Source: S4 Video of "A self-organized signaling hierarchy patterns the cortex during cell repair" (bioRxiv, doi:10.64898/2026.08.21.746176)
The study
The authors wound the surface of living frog oocytes with a laser, film the cell cortex (the layer beneath the plasma membrane) during repair, and use custom software to measure where and when the Rho GTPases Rho and Cdc42, and proteins downstream of Cdc42, accumulate.

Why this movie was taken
It is part of the basic description of downstream Cdc42 targets, in a control oocyte. Left: confocal view of the cortex, with cofilin (eGFP-cofilin, cyan; a protein that promotes actin filament disassembly) and active, GTP-bound Cdc42 (Cdc42-T; probe mRFP-wGBD, red). Right: a plot of the same movie, with normalised intensity of each signal averaged over pixels equidistant from a reference path around the wound; x is distance in microns, wound centre at 0. Each time point is an average projection of six optical planes 1 µm apart; 9.3 s between frames, 186 s in total, clock under the plot. The length of the scale bar is not stated for this movie.

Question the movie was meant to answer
Where does cofilin accumulate relative to active Cdc42 around a wound, and does this relationship change over time?

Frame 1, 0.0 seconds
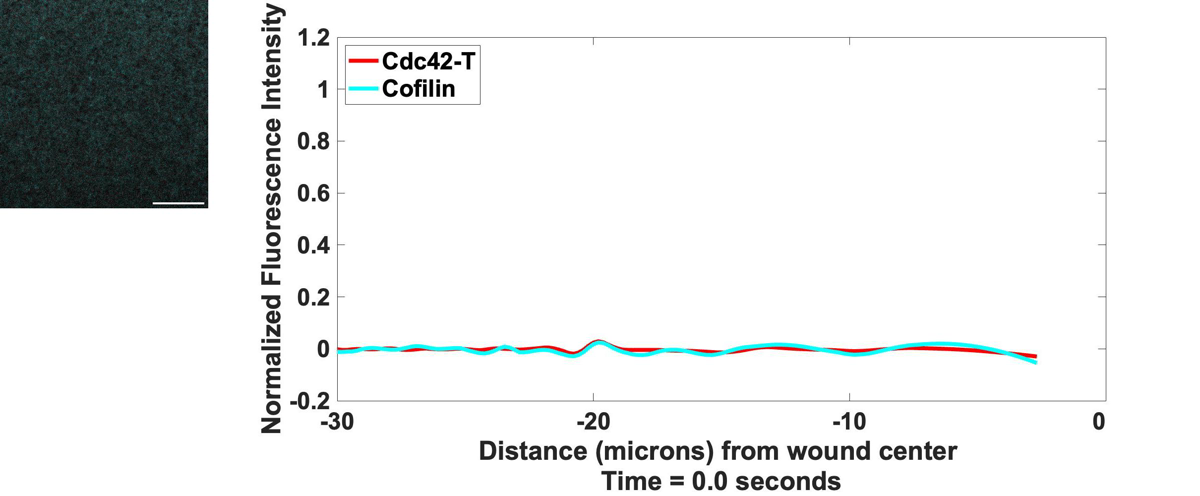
The Xenopus oocyte is a giant cell that survives surface damage by resealing its plasma membrane and rebuilding the actin cortex beneath it. In earlier work on this system, calcium entering through the breach triggers rapid membrane patching, and within tens of seconds Rho and Cdc42 become active in concentric zones, Rho inside and Cdc42 around it. Rho drives myosin-2 contraction, while Cdc42 promotes actin assembly, and the resulting actomyosin ring closes inward over minutes. Closure also needs old filaments to be taken apart, which recycles actin subunits and lets the ring remodel as it shrinks. Cofilin severs and disassembles filaments, and it can be switched off by LIM kinase, which Cdc42 can activate through PAK. Cofilin could therefore sit within the Cdc42 zone, or be kept out of it, and the movie tests which.

At this moment the cortex is at rest, with no wound visible. Cofilin is spread as a fine, low mottle, probably a mix of cytoplasmic and actin-bound protein, and the wGBD probe reports almost no local Cdc42 activity. Both profiles stay near zero at every distance, so neither protein is yet patterned around the future wound site, and any later peak can be read as recruitment or activation.

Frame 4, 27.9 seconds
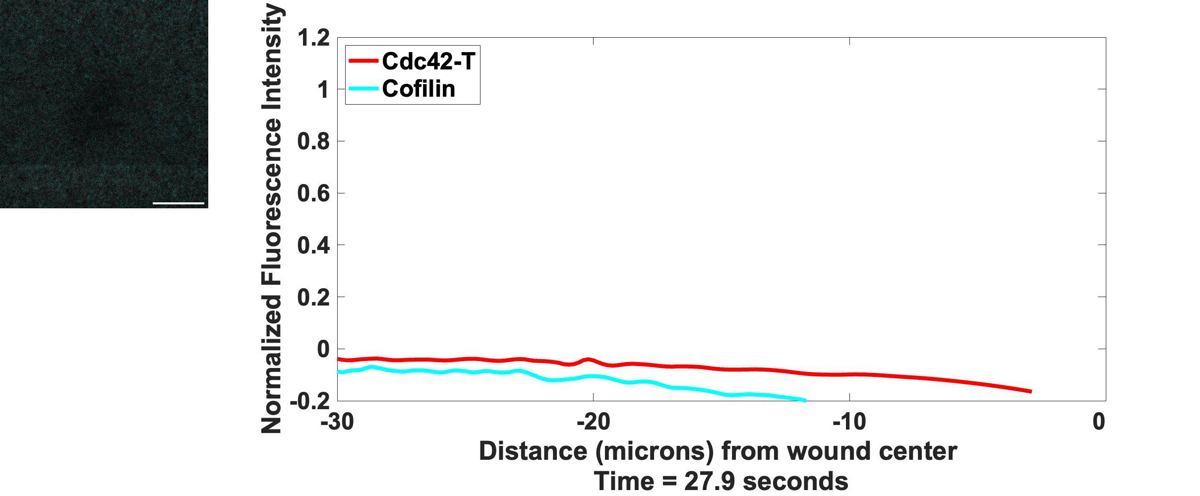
The laser has now breached the oocyte surface, and the cell is in the brief phase between damage and an organised cortical response. Cofilin and the wGBD probe stayed flat through 18.6 s, so the wound falls after that time point, probably while or just before this one was acquired. A dim, diffuse patch has appeared in the cortex. On the plot cofilin drops below −0.2 within about 12 µm of the centre while Cdc42-T reaches only −0.16, but this contrast comes from scaling each channel to its own maximum: in the images both signals fall to about half near the centre and to about 0.8 of their resting level far away.

A loss shared so equally is not specific to cofilin. The dimming also ends abruptly along a straight scan line, beyond which the cortex is as bright as before, so much of it is an acquisition or focus effect as the cell is struck, and should not be read as cofilin release or Cdc42 inactivation. Some destruction of cortex under the deepest dip is likely, though this time point cannot show how much. Neither profile has a peak, so no Cdc42 zone or cofilin recruitment is detectable yet.

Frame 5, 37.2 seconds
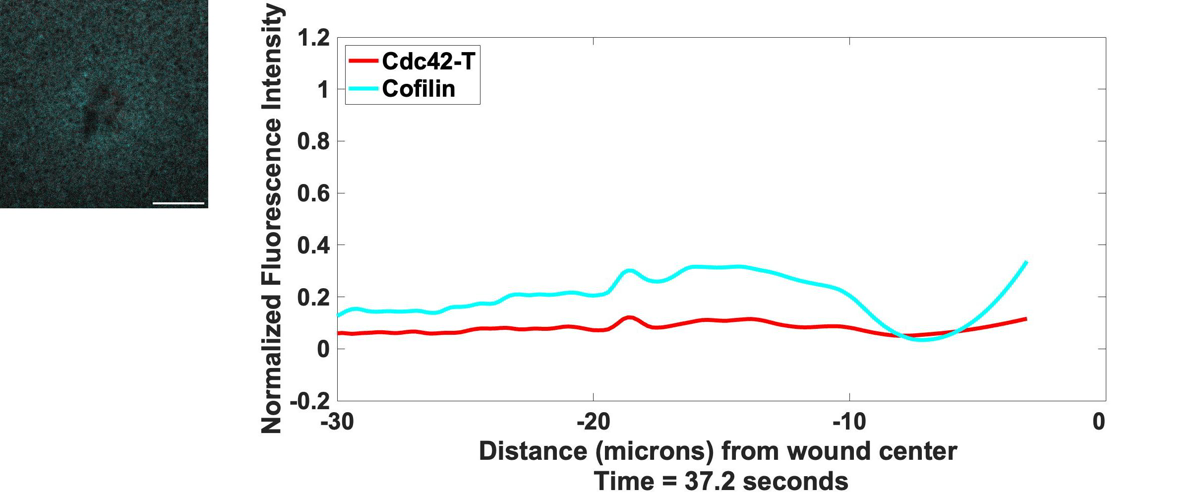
The oocyte now shows a broad, diffuse halo of cofilin around the breach, before a distinct zone of active Cdc42 appears. Cofilin has a plateau of about 0.31 at 14–16 µm that falls to about 0.14 at 30 µm. Cdc42-T stays between 0.05 and 0.12 on the plot with no clear peak, but its scale is compressed by the much stronger probe signal that sets its maximum: in the images the wGBD probe is also raised near the wound, by about 17% over distant cortex against about 30% for cofilin. Both signals have also risen far away, so some of the gain is shared and probably optical. The larger cofilin halo suggests real local enrichment. Calcium-triggered dephosphorylation could be activating cofilin to bind damaged filaments, though cytoplasmic cofilin welling up would look similar.

The wound is now a small, ragged set of dark gaps, matching a cofilin trough near 7 µm. Cofilin rises again to about 0.33 inside it, perhaps in cytoplasm or patching material, though few pixels are averaged there. Cofilin has recovered at 10–12 µm, so most of the wide dimming at wounding was transient rather than destroyed cortex.

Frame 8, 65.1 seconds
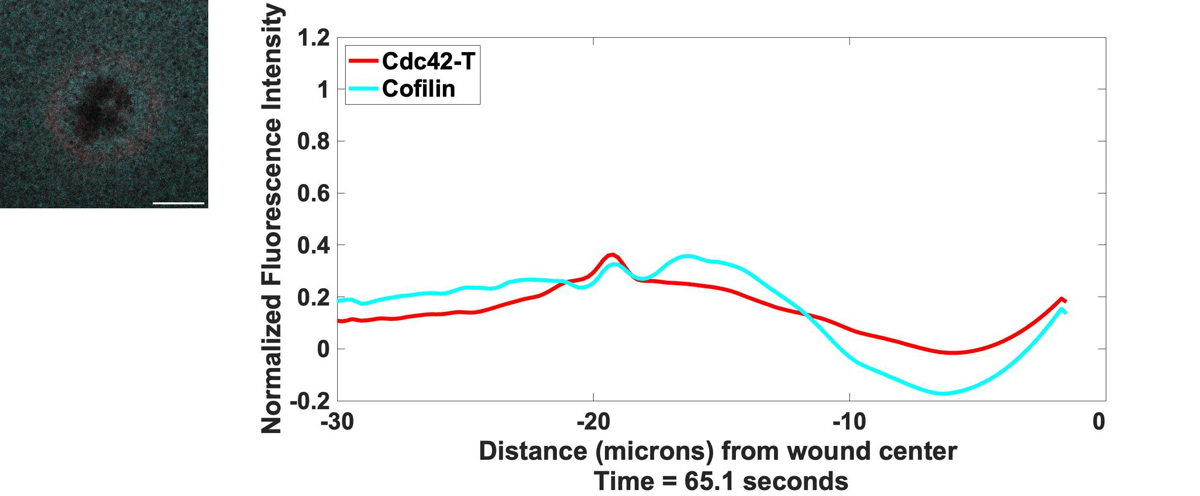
The oocyte has now switched on Cdc42 in a ring around the wound. The wGBD probe first builds a broad halo, which by 55.8 s stands about 30% above distant cortex, as strongly as cofilin's and over the same region. Between 55.8 and 65.1 s a sharper ring emerges at the halo's outer part, with Cdc42-T reaching about 0.36 at 19 µm and a shoulder extending inward. That is roughly 40 s after wounding, in line with earlier work. A small bump near 19–20 µm has been present in both profiles since before wounding and probably comes from how pixels are averaged around the path, but the ring is now visible in the cortex itself.

Cofilin does not follow this rise: it stays near 0.33 at 19 µm, while its maximum, about 0.36, sits near 16 µm. Its halo remains broad, highest just inside the new ring but continuing through it. The ring has therefore formed within cortex already enriched in cofilin, without yet drawing in more. LIM kinase downstream of Cdc42 could be limiting cofilin there, but this is only a guess.

The wound grows roughly tenfold in area from its first ragged gaps, with the cofilin trough deepening to −0.17 and its edge passing 10 µm, probably through recoil of the tense cortex or continued actin loss at its edge.

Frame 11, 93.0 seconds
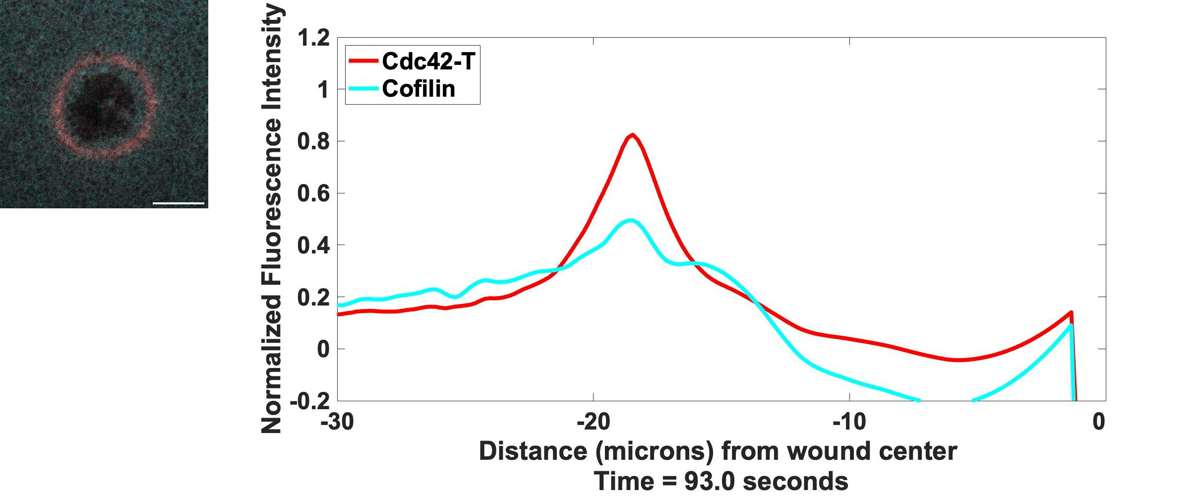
The oocyte is amplifying Cdc42 activity within a narrow band, and cofilin is now beginning to build up there too. Cdc42-T climbs almost steadily from 0.36 to 0.82, while its level at 14–15 µm hardly changes, so activation is focused rather than spreading. In earlier work, the GAP Abr restrains Cdc42 on the inner, Rho side, which could help keep the band narrow.

Cofilin at the same radius rises later and faster with time, from 0.33 to 0.50, while its inner shoulder stays near 0.33. Its maximum has thus moved from inside the Cdc42 zone onto it, which weakens my guess that LIM kinase limits cofilin there. Cofilin is probably binding new Cdc42-driven actin as it ages, although the shared averaging bump could exaggerate the overlap.

The ring's peak has shifted inward only slightly, to about 18.5 µm, perhaps the start of closure. Inside it, the cofilin-poor area still widens to about 12 µm, so the inner cortex is still losing cofilin or retracting.

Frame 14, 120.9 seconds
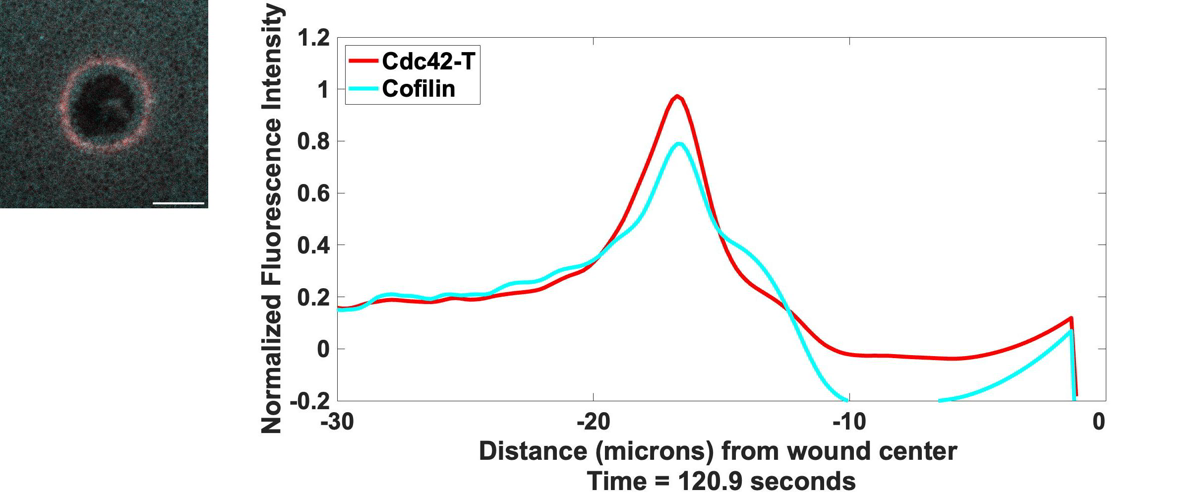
The oocyte has begun closing the wound: the Cdc42 zone moves inward from about 18.5 to 16.7 µm, slowly at first and then at roughly 4 µm per minute. Cdc42 activity falls on the outer flank while rising ahead of the old peak, so the zone is travelling. Contraction-driven cortical flow could carry it, or new activation could be favoured at its inner edge; these profiles cannot separate the two. In earlier work on this system active Cdc42 is lost throughout its zone, so that activation shapes it, whereas preferential loss at the trailing edge belongs to Rho (PMC6910828).

Cdc42-T is levelling off, from 0.82 to 0.97, while cofilin climbs steadily from 0.50 to 0.79. This divergence, at a peak that now moves, makes a fixed averaging bump an unlikely explanation for the overlap. Cofilin probably loads onto actin accumulating in the zone, enabling turnover as the ring shrinks.

Cofilin's inner shoulder also advances and still exceeds Cdc42-T near 14 µm, perhaps on older filaments. The cofilin-poor area has stopped widening and just begins to shrink, although cofilin near 10 µm keeps falling.

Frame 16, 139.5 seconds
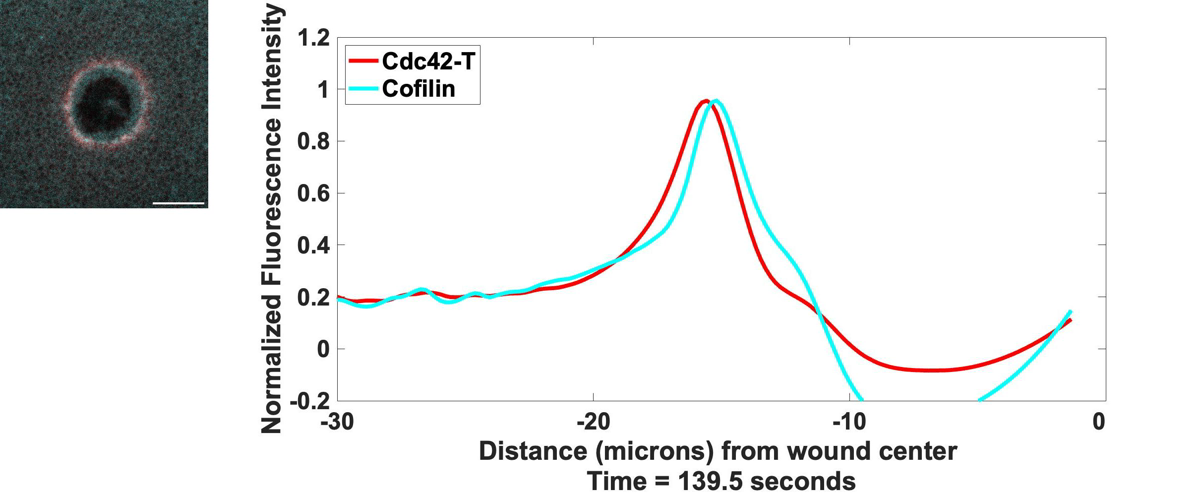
The oocyte keeps closing the wound, and cofilin is now shifting toward the inner side of the Cdc42 zone. The Cdc42-T peak moves steadily from 16.7 to 15.6 µm, while cofilin's moves from about 16.6 to 15.2 µm, opening an offset of roughly 0.4 µm. This is small, but it grows with time and the whole cofilin profile shifts, so a fixed misalignment between channels is unlikely.

Cdc42 activity has plateaued near its maximum, whereas cofilin still climbs, from 0.79 to 0.96. Since each channel is normalised, the equal heights do not mean equal amounts. Cofilin probably accumulates on ageing filaments built under active Cdc42 and carried inward, where disassembly would let the ring shrink. LIM kinase inhibition in the outer Cdc42 zone could also produce this offset, so that idea, weakened earlier, remains open.

The inner cofilin boundary now advances too, by about 1 µm, so cofilin-bearing cortex is probably moving into the cofilin-poor area.

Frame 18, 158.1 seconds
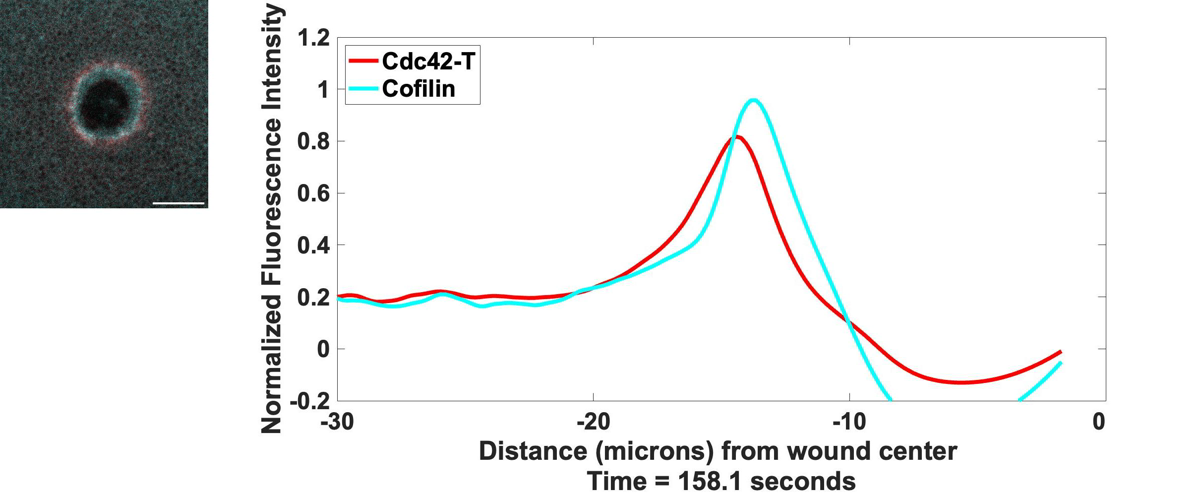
The oocyte is closing the wound with its cofilin band now clearly lining the inside of the Cdc42 zone. Cofilin's peak moves from 15.2 to 13.7 µm, faster than that of Cdc42-T (15.6 to 14.4 µm), so the offset widens steadily to about 0.7 µm, with overlap remaining. Cofilin also fills in its inner shoulder and nearly halves at 16 µm, where more Cdc42 activity persists.

Cdc42 activity has passed its maximum, its peak falling from 0.96 to 0.82, while cofilin levels off near 0.96. Distant Cdc42-T holds near 0.2, arguing against simple bleaching or focus loss; inactivation, perhaps by Abr, probably now outpaces activation. Cofilin's rise and plateau thus lag those of Cdc42, as expected if it binds ageing filaments carried inward. LIM kinase inhibition on the outer flank remains equally possible, since actin itself is not labelled.

The inner cofilin boundary advances another micron or so, shrinking the cofilin-poor area.

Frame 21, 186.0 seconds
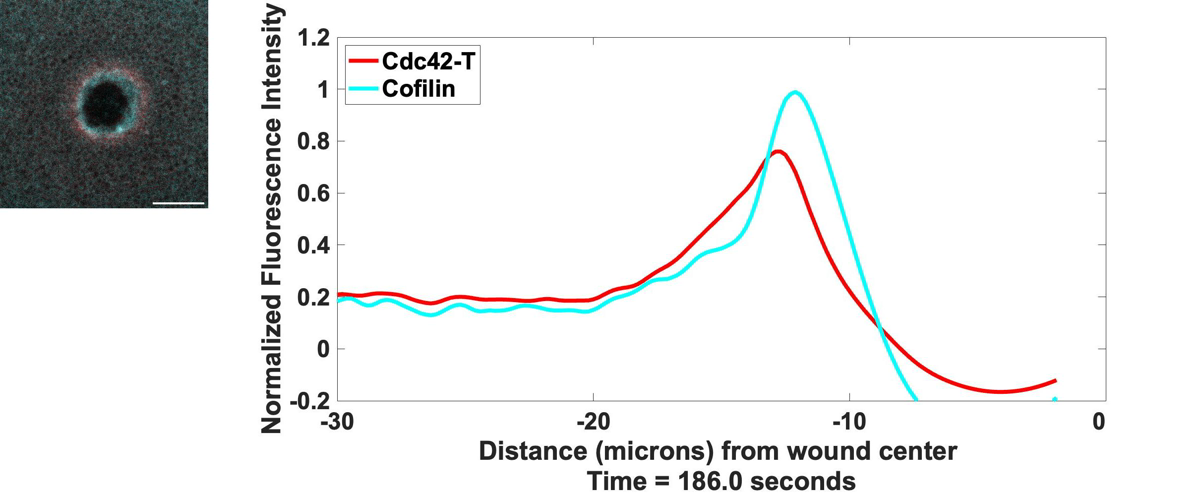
The oocyte is still closing the wound, with the peaks of its cofilin and Cdc42 zones travelling inward together while their outer edges draw apart. Cdc42-T moves from 14.4 to 12.8 µm and cofilin from 13.7 to 12.1 µm, both at about 3.5 µm per minute, so the offset between the averaged peaks holds near 0.7 µm. Averaging around an uneven ring hides part of it: measured segment by segment the offset grows from about 1.0 to 1.4 µm.

Cdc42 activity slips from 0.82 to 0.77, then steadies near 0.76, so activation and removal are roughly balanced at its peak. Its outer flank becomes a longer tail, also seen within individual segments of the ring, while cofilin's stays steep. At half height, cofilin's outer edge now lies about 2.5 µm inside that of Cdc42, up from 1.6 µm, so the rear of the Cdc42 zone lags behind the cofilin band. Cofilin's own peak levels off near 1. Binding to older filaments at the inner side, or inhibition through LIM kinase outside, would both fit.

Cofilin also concentrates in a growing bright cluster at one point on the inner edge of the ring, perhaps a local build-up of actin. The cofilin-poor wound shrinks by another micron but remains open.

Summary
The Xenopus oocyte repairs its cortex by activating Cdc42 around a wound; in earlier work this promotes assembly of actin that, with Rho-driven contraction, closes the hole. Cofilin could provide the filament turnover that closure needs. Both signals were flat until 18.6 s, and damage appeared by 27.9 s, when both dimmed equally, largely as an acquisition or focus effect. At 37.2 s cofilin formed a broad halo around the breach, and by 46.5–55.8 s the wGBD probe had a similar one. A sharper Cdc42 ring emerged by 65.1 s and reached 0.82 near 18.5 µm by 93.0 s, while the cofilin-poor interior widened and cofilin began building in the ring. Cdc42 levelled off near 0.97 by 120.9 s as the zone moved inward; cofilin kept rising to about 0.96 at 139.5 s. By 158.1 s cofilin's peak lay about 0.7 µm inside that of Cdc42. Both peaks then moved inward at about 3.5 µm per minute, reaching 12.1 and 12.8 µm at 186.0 s, while Cdc42 kept a lengthening outer tail and the wound stayed open.

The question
Cofilin accumulates around the wound in a band that overlaps active Cdc42 and comes to lie partly inside it, and the relationship does change. Cofilin is a diffuse halo before the Cdc42 ring (37.2 s), highest just inside the ring but continuing through it as it forms (65.1 s), coincident with it but weaker (93.0 s), then offset inward by about 0.4 µm (139.5 s) and 0.7 µm (158.1–186.0 s) in the averaged profile. Segment by segment the late offset is larger, about 1.0 growing to 1.4 µm, and cofilin lies inward all around the ring, which a shift between channels would not produce. The movie answers this clearly for this one wound. It is less certain about the early halo, which both signals share while overall brightness was changing. It does not show why cofilin shifts, and separate normalisation prevents comparison of amounts.

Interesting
1. Cofilin gathers before a Cdc42 ring is detectable (37.2 s), but the wGBD probe soon shows a halo of the same size and place. Companion films of Arp2/3 and cortactin show much weaker or no early halo, which argues against a general optical cause, though those are other wounds. Calcium-triggered dephosphorylation could be activating cofilin, or cytoplasm could be welling up. Confidence is low to moderate. Soluble eGFP as a control, calcium-free medium, and phospho-mimetic cofilin would test this.

2. Cofilin in the ring lags Cdc42, and its offset appears only once the zone is moving (120.9–158.1 s). Arp2/3 and cortactin also end up about 0.5–1 µm inside Cdc42 in companion films, so the shift is not unique to cofilin. That favours a shared cause, such as actin networks carried inward or ageing behind Cdc42, over LIM kinase exclusion alone. The timing is fairly certain, the cause is not. Labelling actin, inhibiting LIM kinase, expressing non-phosphorylatable cofilin, and blocking myosin-2 to slow flow would help separate these.

3. The Cdc42 zone becomes lopsided late, with a lower peak and a long outer tail that cofilin follows only weakly (186.0 s). The tail persists within single segments of the ring, so averaging an irregular ring does not explain it. In earlier work active Cdc42 is lost throughout its zone, partly by RhoGDI extraction (PMC6910828), so removal at the rear may be slower than the ring's advance. Confidence is fairly high for the shape, low for the cause. Changing RhoGDI or Abr levels and following the tail would test this.

